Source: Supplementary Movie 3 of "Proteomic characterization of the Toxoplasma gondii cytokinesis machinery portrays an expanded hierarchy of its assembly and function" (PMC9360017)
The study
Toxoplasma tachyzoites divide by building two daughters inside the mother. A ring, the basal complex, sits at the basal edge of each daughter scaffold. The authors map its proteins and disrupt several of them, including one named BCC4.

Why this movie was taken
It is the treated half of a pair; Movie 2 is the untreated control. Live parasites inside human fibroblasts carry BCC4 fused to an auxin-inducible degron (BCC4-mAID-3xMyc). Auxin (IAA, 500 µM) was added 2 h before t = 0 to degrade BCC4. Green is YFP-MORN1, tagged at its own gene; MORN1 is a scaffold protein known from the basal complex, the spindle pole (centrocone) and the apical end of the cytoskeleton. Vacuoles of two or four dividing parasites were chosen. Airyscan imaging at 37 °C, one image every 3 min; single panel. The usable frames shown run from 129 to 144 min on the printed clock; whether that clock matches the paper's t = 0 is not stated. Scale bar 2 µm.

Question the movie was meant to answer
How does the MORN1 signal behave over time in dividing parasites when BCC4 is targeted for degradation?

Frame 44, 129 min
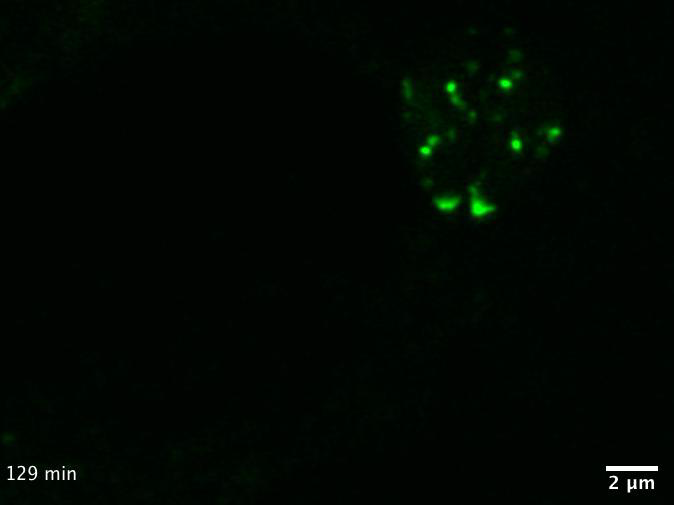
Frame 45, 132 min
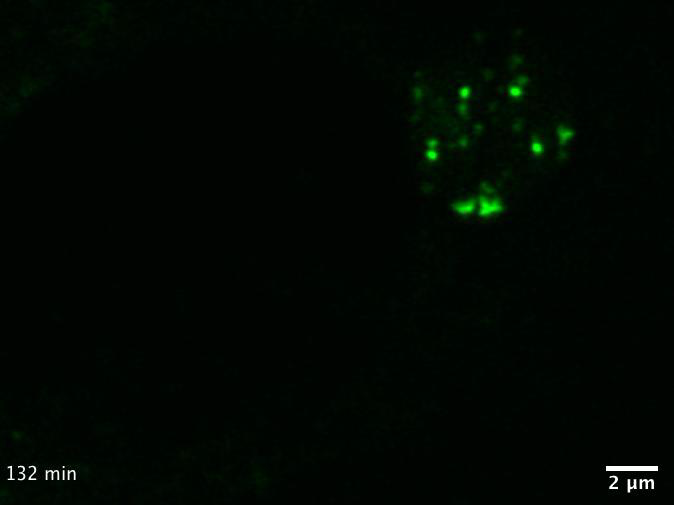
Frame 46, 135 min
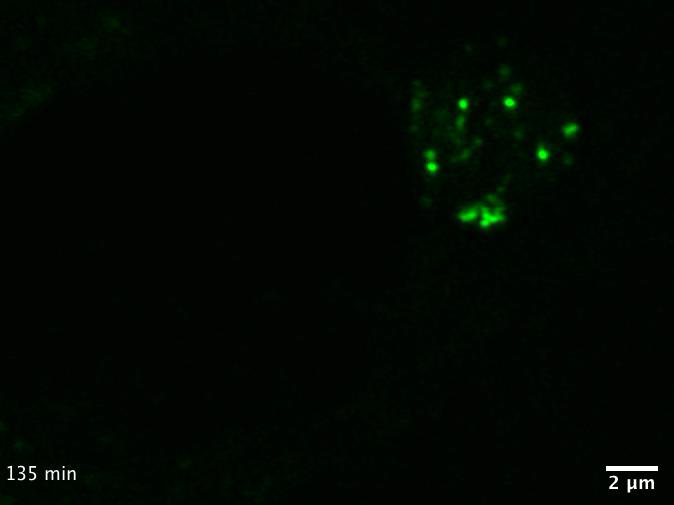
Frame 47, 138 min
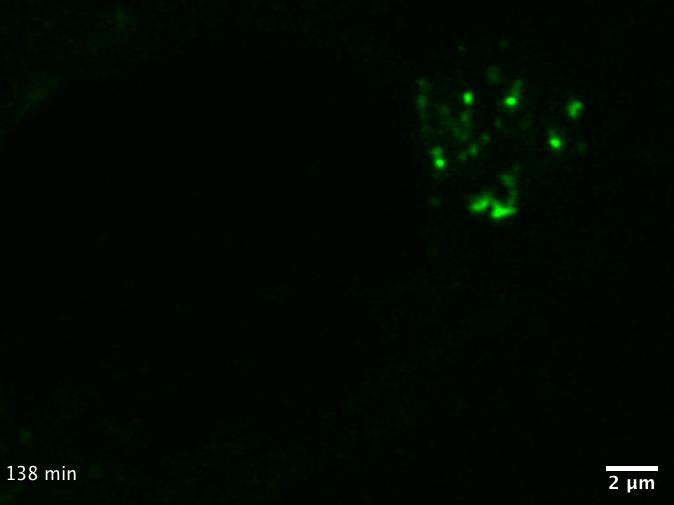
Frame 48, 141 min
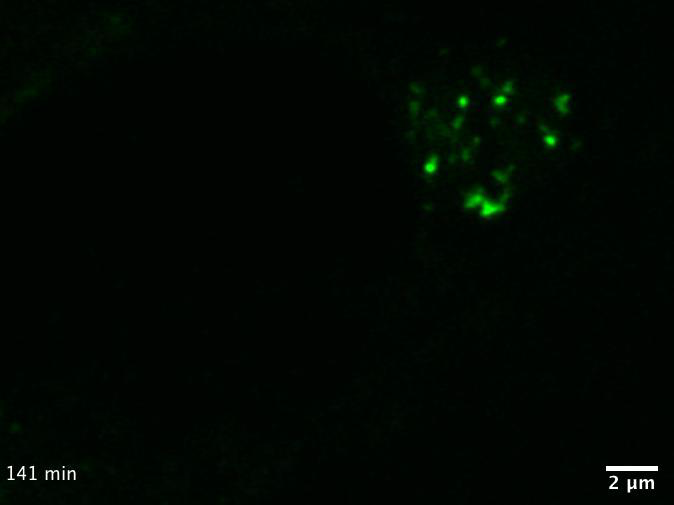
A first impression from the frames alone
A sister centrocone pair rotates about 45° at constant spacing, from nearly along the vacuole's apical-basal axis toward crossing it. Seen: the pair's axis goes from about 10° to about 55-57° off the line between presumed apical dots and basal complexes, while its projected spacing stays near 2.3-2.4 µm. The neighbouring mother's pair tilts only about 5° and lengthens slightly, from roughly 2.7 to 2.9 µm. Established: sister daughters usually grow side by side, so poles stacked along the mother's long axis are not the usual arrangement. Rolling of the mother about its long axis cannot exchange axial for lateral separation. Inference: the dividing nucleus, or the nucleus with its centrosomes, may be turning inside the mother. Intact daughter scaffolds may normally fix nuclear orientation, and ring breakage may release it. The control has not been compared for this.

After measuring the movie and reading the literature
Paired spindle poles swing inside a dividing parasite
In one of two dividing Toxoplasma treated to remove BCC4, the two spindle poles swung about 45 degrees in 15 minutes without moving apart; well-separated untreated pairs turned about half as much, and one vacuole of each kind cannot show whether the treatment caused it.

What cannot be tested comes first. Only MORN1 is labelled, depth is not given, and there is one vacuole per condition. Nuclear rotation, tilt in depth and any role of ring loss therefore stay open.

The turn itself is real, in 1 of 2 treated mothers. Tracking from the first separation confirms that the right-hand foci are sisters. Between 129 and 144 min their axis goes from 10 to 56 degrees from image vertical while spacing stays at 2.3-2.5 µm. The neighbouring pair moves about 5 degrees, so drift and image rotation are excluded. The flagged window is part of a there-and-back swing: side by side at 24-36 min, stacked along the vacuole at 102-120 min, side by side again by 165 min.

Nearby MORN1 fragments move, but not as one body with the poles. Of four followed, three turn in the same sense by unequal amounts (61, 29 and 30 degrees against 46); the fourth, too near the centre to trust, turns the other way. The vacuole shortens and widens and the maternal basal complexes rearrange in the same minutes. I favour a general shift of the mother's contents in a crowded, reshaping vacuole. That is inference.

The control gives a mixed answer. One untreated pair turns from 85 to 29 degrees as it separates, so stacked poles occur with BCC4 intact; short pairs turn up to 61 degrees in 15 min or more, perhaps partly by tilting in depth. The fair comparison is with long pairs. There, both measurable control pairs turn about 23-24 degrees in 15 min, and while lengthening. None of them makes the constant-spacing 46-degree turn. An untreated fixed mother shows daughters pointing different ways inside intact rings. So turning is not specific to treatment, but a larger swing after BCC4 loss is not excluded. Against that idea, the other treated mother does not swing, and all rings were broken by 75 min, about 54 minutes before the fast phase.

The paper reports ring assembly and breakage. Fig. 7d stops at 90 min; Figs. 6 and 7 contain no pole-angle measurement, and keyword searches of three supplements found none. The nearest paper opened, on MORN1 loss, shows conjoined daughters facing opposite ways but no pole motion. What is left as new is a measured swing of one pole pair beside smaller turns in controls. A volume time-lapse with nuclear and membrane markers over many mothers would decide.

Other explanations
1. Ring breakage lets the nucleus turn more freely (the reader's reading), about 20%. For: presumed mother axis barely moves in projection; long control pairs do not reach 46 deg; fragments do not follow rigidly. Against: pair A, also with broken rings, does not turn (1 of 2 mothers); rings were all broken by 75 min, yet the fast swing starts about 54 min later. No nuclear marker.
2. Whole mother B tilts or rolls in depth, about 20%. For: maternal basal complexes go from side by side to stacked or looped, the vacuole shortens. Against: constant pole spacing; the apical-basal line changes under 9 deg in projection.
3. Treatment-driven splaying toward double-headed daughters, about 8%. For: wide daughters and double-headed parasites in Figs. 6 and 7. Against: B pair does not lengthen and pair A does not swing.
4. Drift, mispairing or mistracking, under 2%.

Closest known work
PMC2924399 (MORN1 null; opened, passages) is nearest: same phenotype class, daughters conjoined at the base with apical complexes on opposing sides, and time-lapse with IMC3 and apicoplast markers. Different: no centrocone tracking or pole turning in the passages read.
PMC9360017 (source; opened): same movie, ring breakage; no pole-axis motion.
PMC9103881 (basal complex review; opened): 'opening an umbrella' and conjoined daughters; no pole turning in the passages read.
PMC9600614 and PMC7343853 (search hits, not opened): spindle and centromere organisation.
Left as new: only the measured swing of one pole pair, with smaller turns in control pairs.

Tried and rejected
Drift or image rotation: rejected. Wrong sister pairing: rejected. One uniform vacuole deformation: fits poorly, A and B turn about 5 and 46 deg.
My own first claim that fragments move as one body with the poles: withdrawn after fragments were tested singly.
My first claim that the control fully removes the cause: withdrawn; at spacing above 2 µm the automatic control tracks gave at most 11 deg (M2, to frame 42) and 7 deg (M3) per 15 min. The M3 automatic track was wrong after frame 40 (its 51 deg value is discarded); re-picking by eye with peak snapping gave about 23 and 24 deg. In that re-pick one M3 focus at frame 40 snapped 5 px away; the lower M2 focus from frame 43 has a bright neighbour, so the M2 value is less certain.
Axially stacked poles as a treatment effect: rejected; untreated M2 turns from 85 to 29 deg from vertical as it separates from 1.0 to 2.7 µm (63-87 min). Three searches on rotation or orientation found no match.

